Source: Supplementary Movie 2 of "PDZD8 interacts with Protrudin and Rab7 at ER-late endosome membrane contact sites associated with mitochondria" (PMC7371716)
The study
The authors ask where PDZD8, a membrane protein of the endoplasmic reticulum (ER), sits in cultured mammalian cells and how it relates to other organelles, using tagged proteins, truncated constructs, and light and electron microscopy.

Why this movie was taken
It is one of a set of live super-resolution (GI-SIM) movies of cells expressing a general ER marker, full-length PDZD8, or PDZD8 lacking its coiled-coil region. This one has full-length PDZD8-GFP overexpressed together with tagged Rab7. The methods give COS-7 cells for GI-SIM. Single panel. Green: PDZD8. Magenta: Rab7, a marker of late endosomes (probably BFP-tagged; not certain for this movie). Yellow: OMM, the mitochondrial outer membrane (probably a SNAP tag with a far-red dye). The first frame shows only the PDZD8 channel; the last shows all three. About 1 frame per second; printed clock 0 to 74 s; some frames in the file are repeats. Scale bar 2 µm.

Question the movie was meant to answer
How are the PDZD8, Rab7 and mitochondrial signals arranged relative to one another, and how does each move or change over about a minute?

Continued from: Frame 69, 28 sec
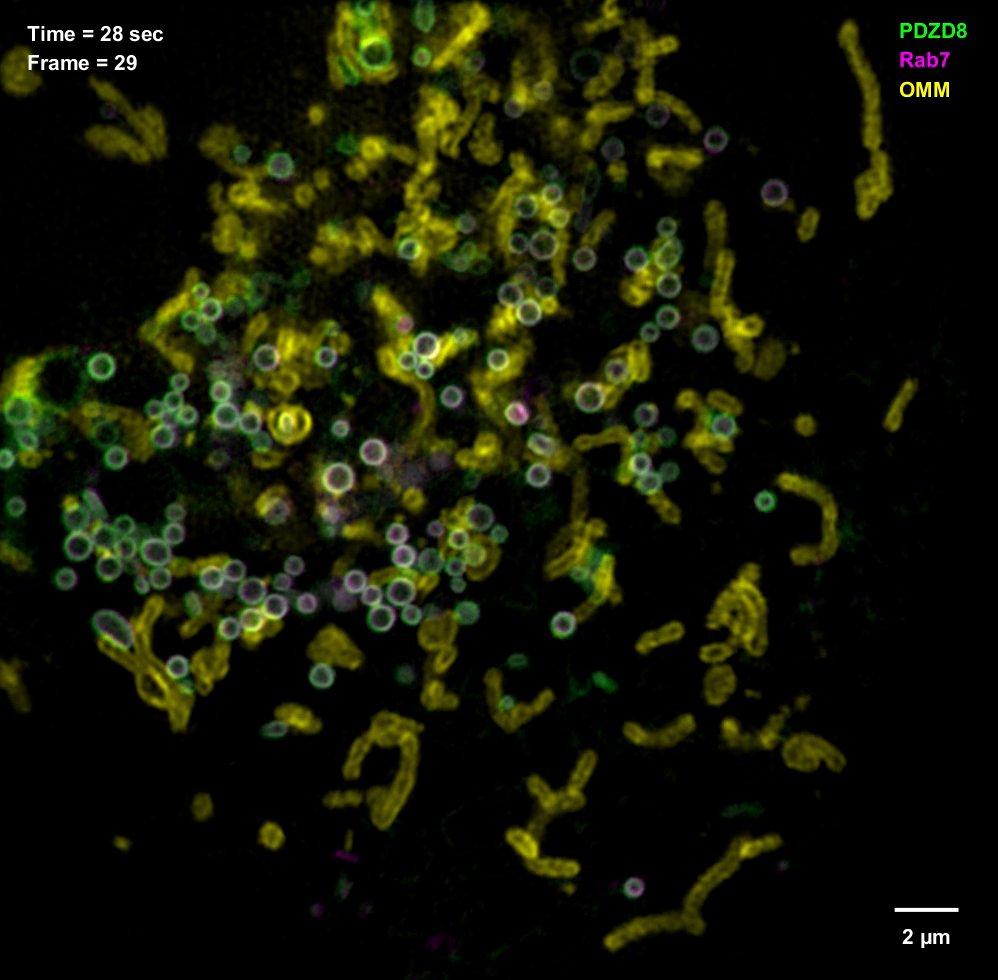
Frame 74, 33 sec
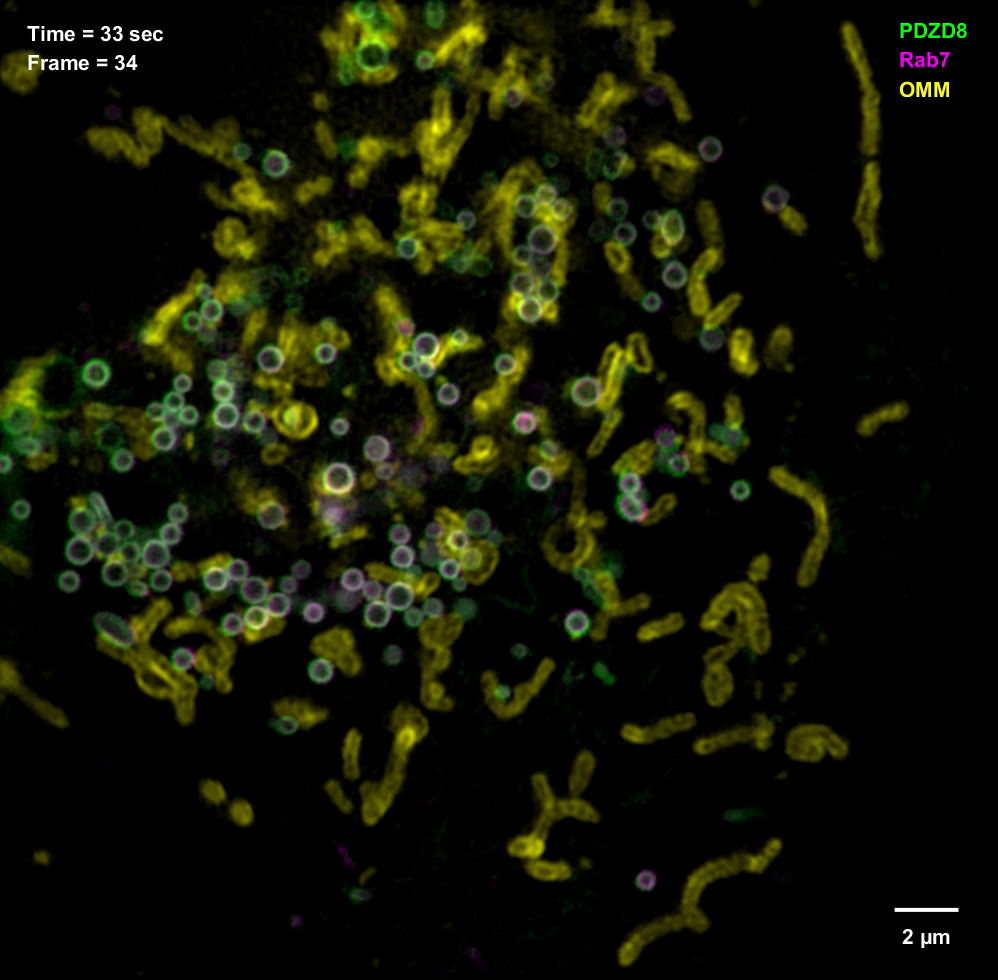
PDZD8-coated late endosomes regain as well as lose mitochondrial partners, so the contacts look reversible. A mitochondrion near the peripheral Rab7-rich endosome closes a gap to reach it by about 30 s and stays beside it, while the endosome moves little. A larger coated endosome right of the cell's middle also keeps its mitochondrial neighbour as that mitochondrion resolves into narrow outlines. Another bright endosome travels about 0.8 µm inward alone, its coat intact.

Mitochondria also bend without a coated endosome as a template: one below the middle curls into a ring about 1.4 µm across with an empty centre. A PDZD8 patch lies nearby, but encirclement alone is now weaker evidence for tethering.

The arch below the clusters comes apart within about a second, so touching or overlapping fits my earlier meeting better than fusion. At the far periphery, the folded one of the two abutting mitochondria straightens outward, and a narrow gap opens between them at about 29–31 s, so their repeated contact has not become fusion.

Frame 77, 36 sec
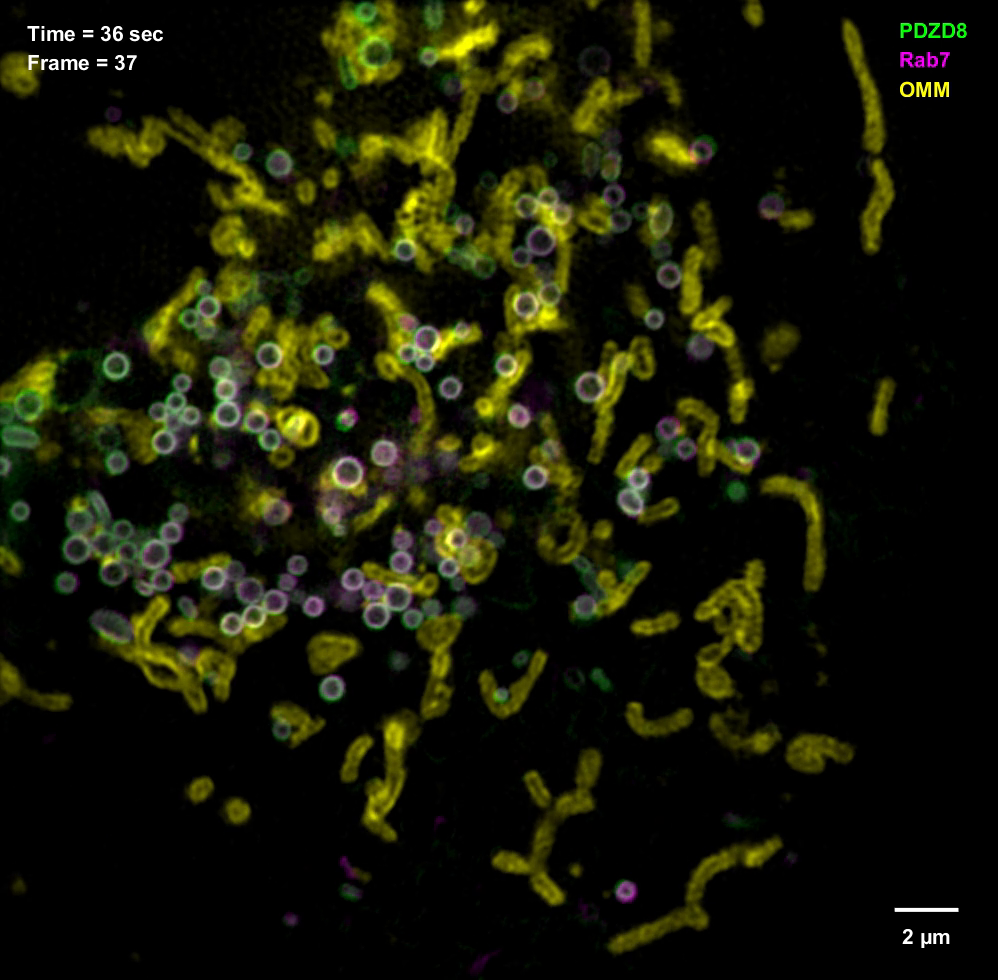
The mitochondrial partners keep changing while late endosomes keep PDZD8, which further supports a coat that outlasts the three-way contact. A bright endosome below the middle moves about 0.5 µm to a mitochondrial end lying by a PDZD8 patch, while one under the large cluster slips just clear of its mitochondrion. The peripheral Rab7-rich endosome stays close to its neighbour as that mitochondrion swings to a new angle. The PDZD8 patch right of the middle now includes a clear round rim carrying Rab7, so part of it is probably a coated endosome that entered focus.

In the central stack, one endosome dims within a second and its neighbour takes its place. Movement out of the optical section is likelier than fusion, though fusion is not excluded.

Mitochondria are also moved without endosomes: one in the far periphery rotates upright within two seconds with no coated body beside it, probably by cytoskeletal pulling.

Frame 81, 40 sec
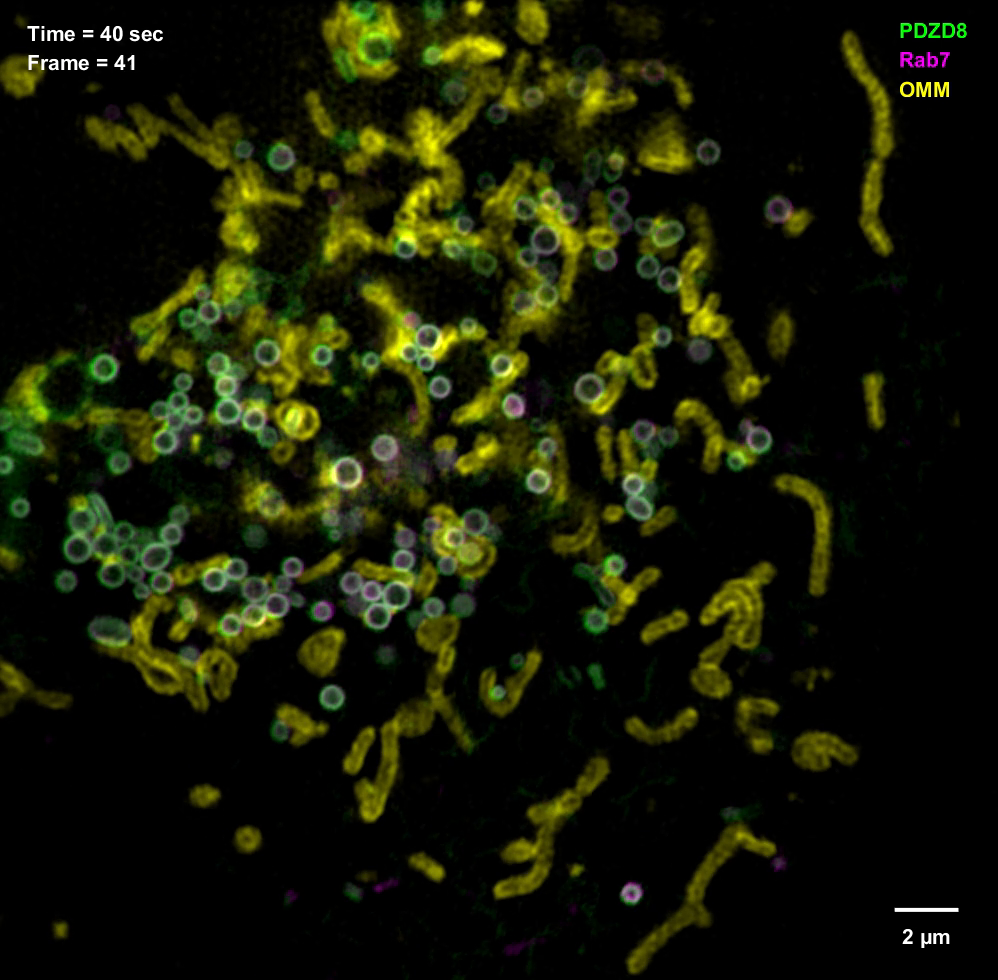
PDZD8-coated late endosomes keep their close associations while mitochondria remodel around them. Right of the cell's middle, the large coated endosome stays against the upper part of its mitochondrion as a lower piece comes away, about 1 µm below. This could be fission at an ER-marked site, but parallel outlines beforehand make parting of overlapping tubules equally plausible. Nearby, two touching endosomes turn together, one still at a mitochondrial tip. Near the top, by contrast, an endosome slips off a mitochondrial end with its PDZD8 and Rab7 rim intact.

An oval PDZD8-coated body, which also carries Rab7, rotates from upright to nearly horizontal, so reorientation may explain some earlier shape changes.

Below the clusters, a small mitochondrial piece separates and moves over 1 µm within about two seconds, with no clearly coated endosome beside it. The empty mitochondrial ring opens into a hook, confirming that curling can be transient. The two far-peripheral rods touch end to end again.

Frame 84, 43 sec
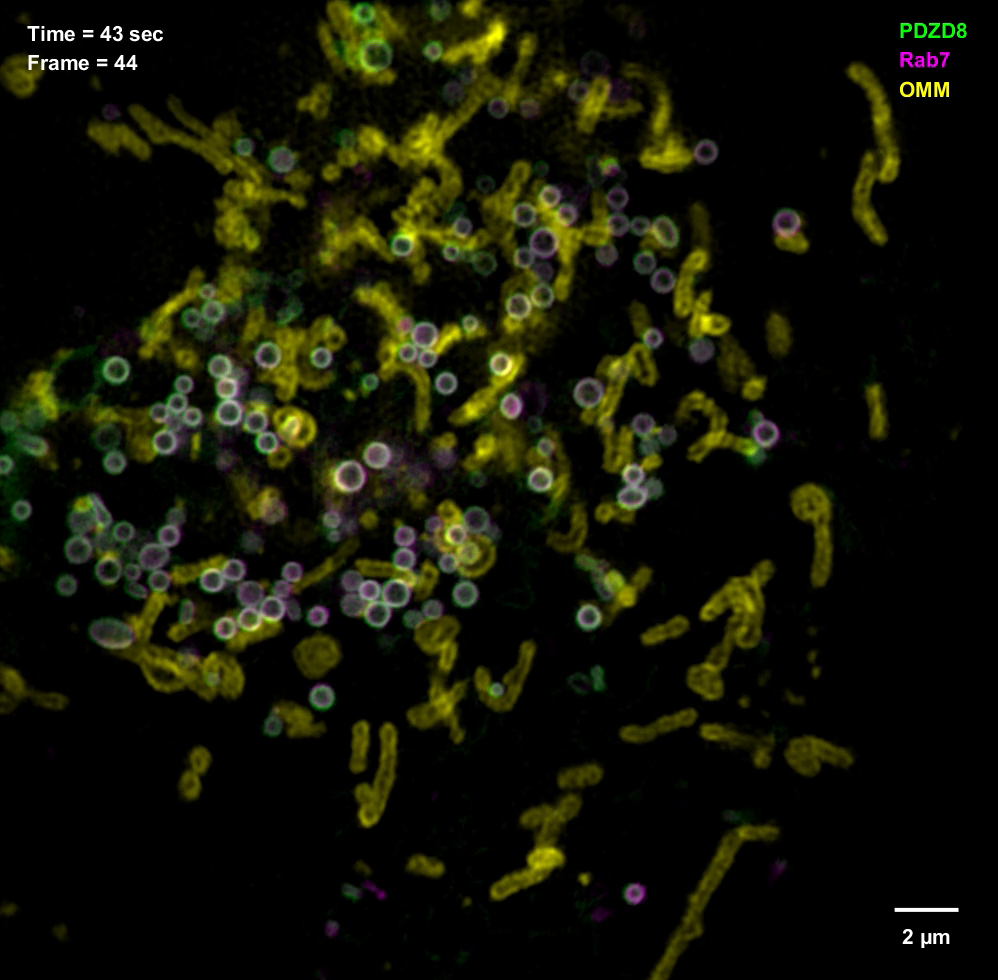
PDZD8-coated late endosomes keep shifting relative to mitochondria without losing their coats. The Rab7-rich endosome near the right periphery moves about 0.5 µm while its mitochondrial neighbour passes from its flank to beneath it. Just below the level of the cell's middle, another mitochondrion extends an arm to a PDZD8-bearing body beside a bright coated endosome, so a contact appears to be gained. The oval PDZD8-coated body swings back toward upright with little change in length, which again favours rotation over relaxation.

The lower mitochondrial piece that seemed to come away from beside the large coated endosome now nearly meets the upper part again, weakening fission there.

Mitochondria still rearrange without coated neighbours. Two compact ones below the clusters, about 2 µm apart, come to touch mainly within one second, probably by cytoskeletal transport; fusion is unproven. A peripheral mitochondrion also curls its end into a bulb or ring. The two far-peripheral rods now slide partly side by side instead of joining, as expected of separate mitochondria.

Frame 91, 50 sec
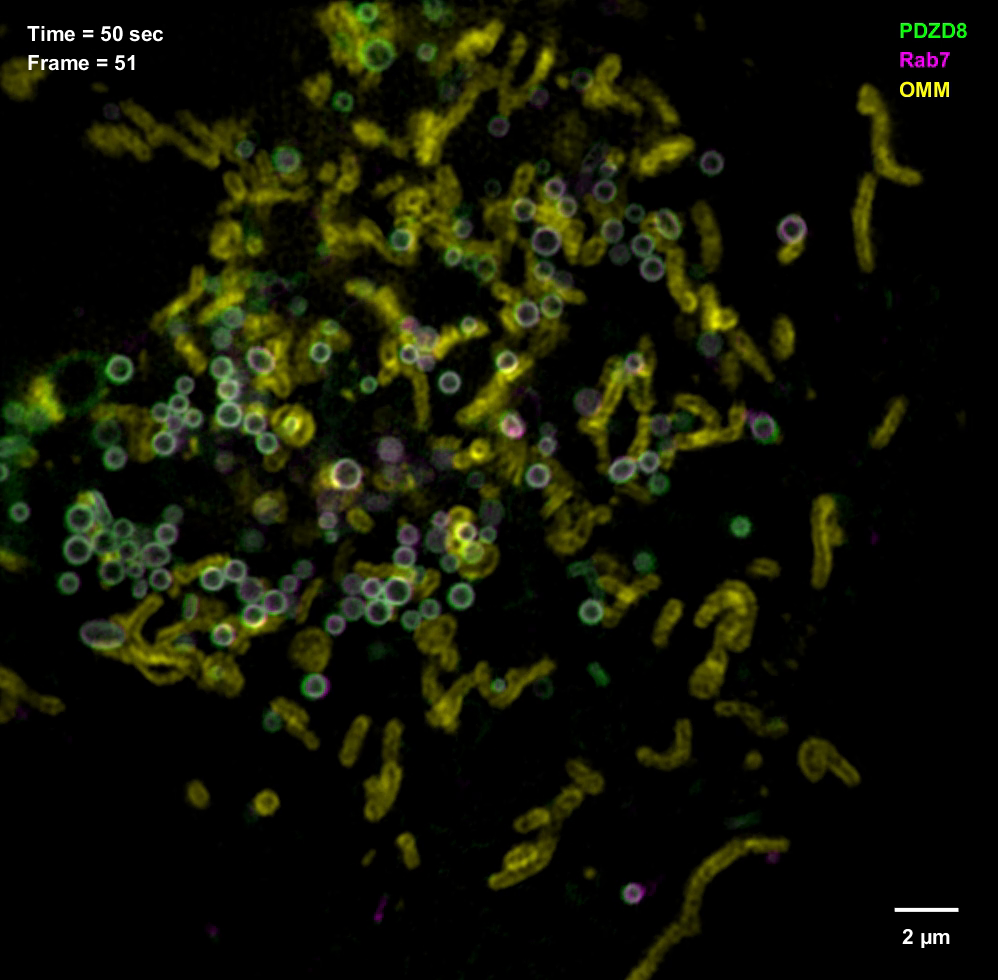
The late endosomes keep their PDZD8 coats, including one relatively poor in Rab7. A small coated body leaves the flank of the bright endosome at a mitochondrial tip and travels over 2 µm toward the lower periphery, about half of it in the last second. It is the endosome that ran outward at about 27 s and later lay beside this brighter neighbour, so it is rejoining the sparse periphery, not budding. Its Rab7 is roughly half as strong, relative to PDZD8, as on most endosomes, showing that strong coating does not need proportionate Rab7.

Nearby, a coated endosome moves about 1 µm onto a mitochondrial bend by about 46 s and stays there. The large coated endosome to its left and another near the middle fade from rims to filled discs, which probably reflects movement out of the optical section rather than coat loss.

The two compact mitochondria that had touched below the clusters part by about 2 µm, so fusion is unlikely. The curled peripheral end largely straightens. One far-peripheral rod swings its end outward past its neighbour, supporting two separate mitochondria.

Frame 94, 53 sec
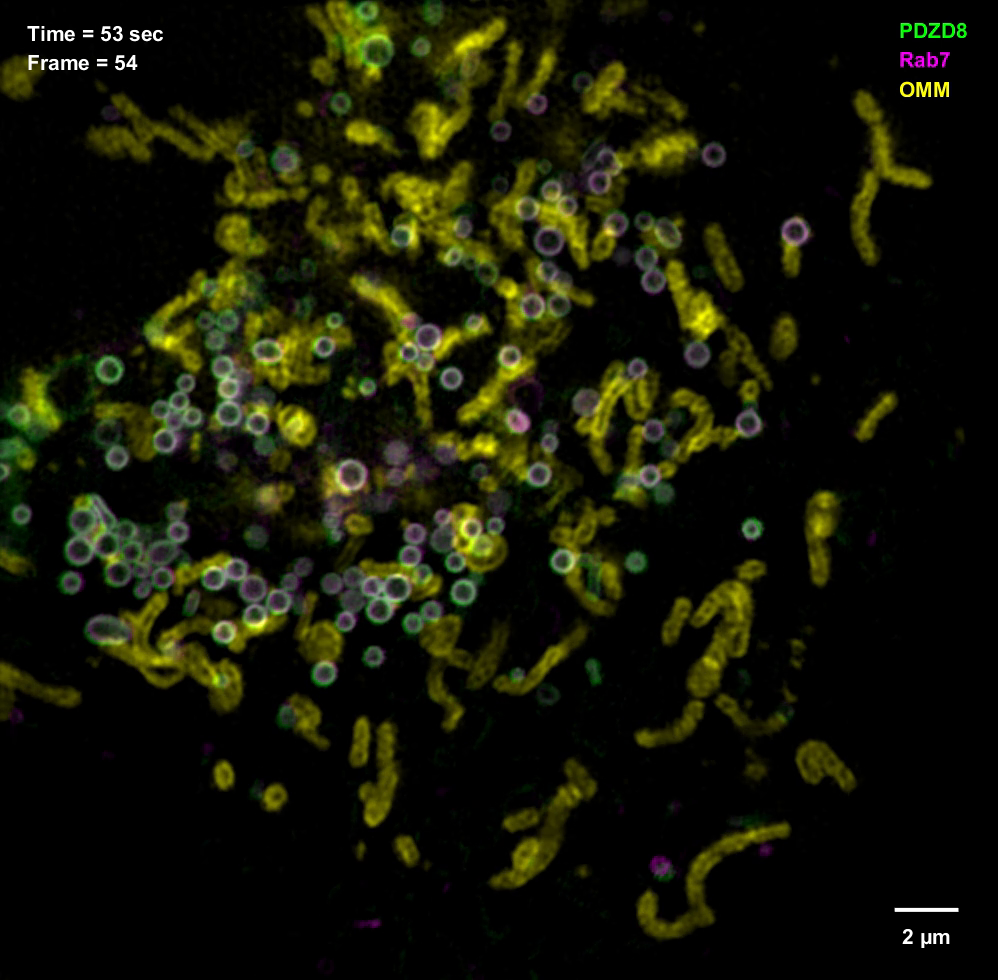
PDZD8-coated late endosomes make fast, short moves while contacts with mitochondria are reshaped around them. Below and right of the cell's middle, a bright endosome goes about 1.8 µm inward, mostly in one second, probably along a microtubule. Its rim keeps PDZD8 and Rab7, and a mitochondrion that also shifts inward curls around the PDZD8 patch beside it, so the association may have been carried along. At the right periphery, another endosome briefly separates from a mitochondrial tip, then lies against it again.

Below the clusters, a V-shaped mitochondrion opens: its long arm straightens outward by about 1 µm and its short arm comes away, by fission or by parting of overlapping tubules. The small PDZD8- and Rab7-bearing body seated in the bend barely moves and stays on the long arm's near end, which suggests attachment.

An oval endosome vanishes from a touching pair in the last second, probably leaving the optical section; fusion is not shown. In the far lower periphery, a long mitochondrion draws back and folds into a hook. The lone Rab7-rich endosome passes within a few tenths of a micrometre of the fold at 52 s, then moves about 1 µm away as the hook closes.

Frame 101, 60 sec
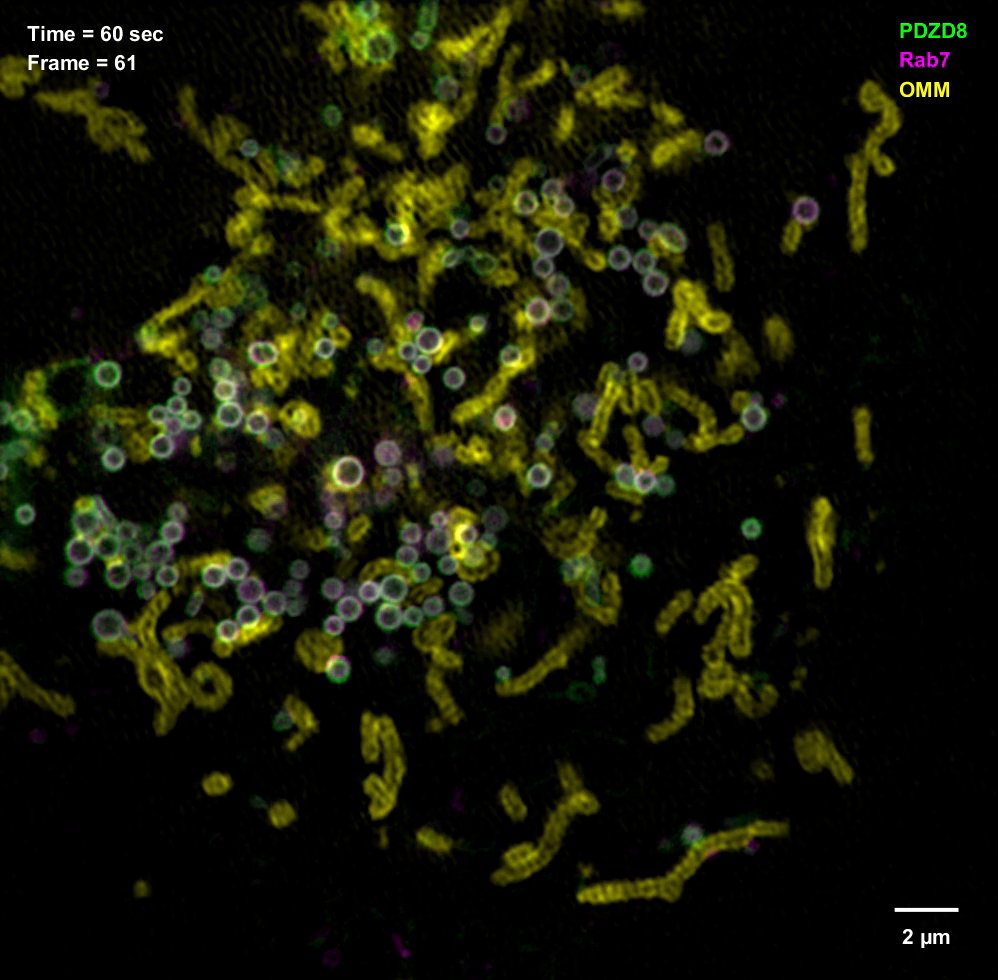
PDZD8-coated late endosomes continue to move with some mitochondria and gain contact with others, which keeps a flexible, reversible tether plausible. At the right periphery, the Rab7-rich endosome and the short mitochondrion beneath it shift together by about 0.7 µm after 56 s, although shared transport could do the same. In the far lower periphery, the endosome that had been alone since the start moves about 1.1 µm onto a bend of the long mitochondrion between 53 and 54 s, then stays there. That mitochondrion's hooked end opens and extends outward by 60 s, probably pulled by the cytoskeleton; the contact comes first, but nothing shows that it drives the straightening.

The oval endosome below the large cluster becomes round between 56 and 57 s with its coat intact. Its rim goes from roughly 1.3 by 0.65 µm to 0.85 µm across, as expected if the membrane rounds at constant area; tilting end-on would leave it narrower. The bright endosome beside the PDZD8 patch fades, probably by leaving focus.

Below the clusters, the straightened mitochondrial arm stays apart from its former neighbour, and the small coated body remains at its near tip.

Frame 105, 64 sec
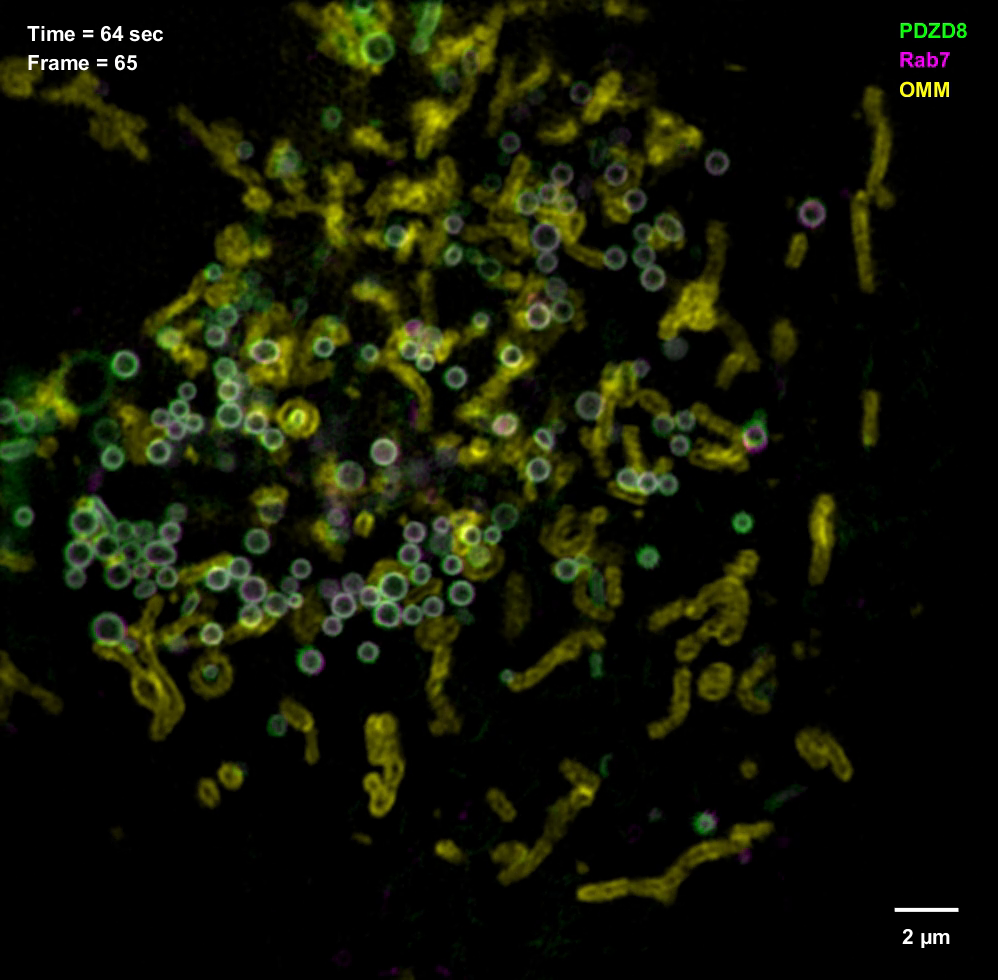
PDZD8-coated late endosomes continue to lose some mitochondrial contacts and gain others, with their coats intact. In the far lower periphery, the body that I had described as staying on a mitochondrial bend detaches after about 62 s and ends roughly half a micrometre away, so that contact was brief. The Rab7-rich endosome at the right periphery also separates narrowly from its mitochondrion by 61 s and remains separate.

Conversely, a mitochondrial ring below the large cluster, apparently empty at 60 s, has a PDZD8-bearing body in its centre from about 61 s. A similar body lay over the same mitochondrial loop until about 54 s and then faded, so it probably left and re-entered the optical section, or the ring turned to face it; nothing shows the mitochondrion growing around it.

Near the middle, one bright endosome fades while its neighbour sharpens into a PDZD8- and Rab7-positive rim, which suits vertical movement better than coat exchange.

The curled one of the two far-peripheral mitochondria straightens, so the rods lie nearly end to end with no coated endosome at their junction, again pointing to cytoskeletal pulling.

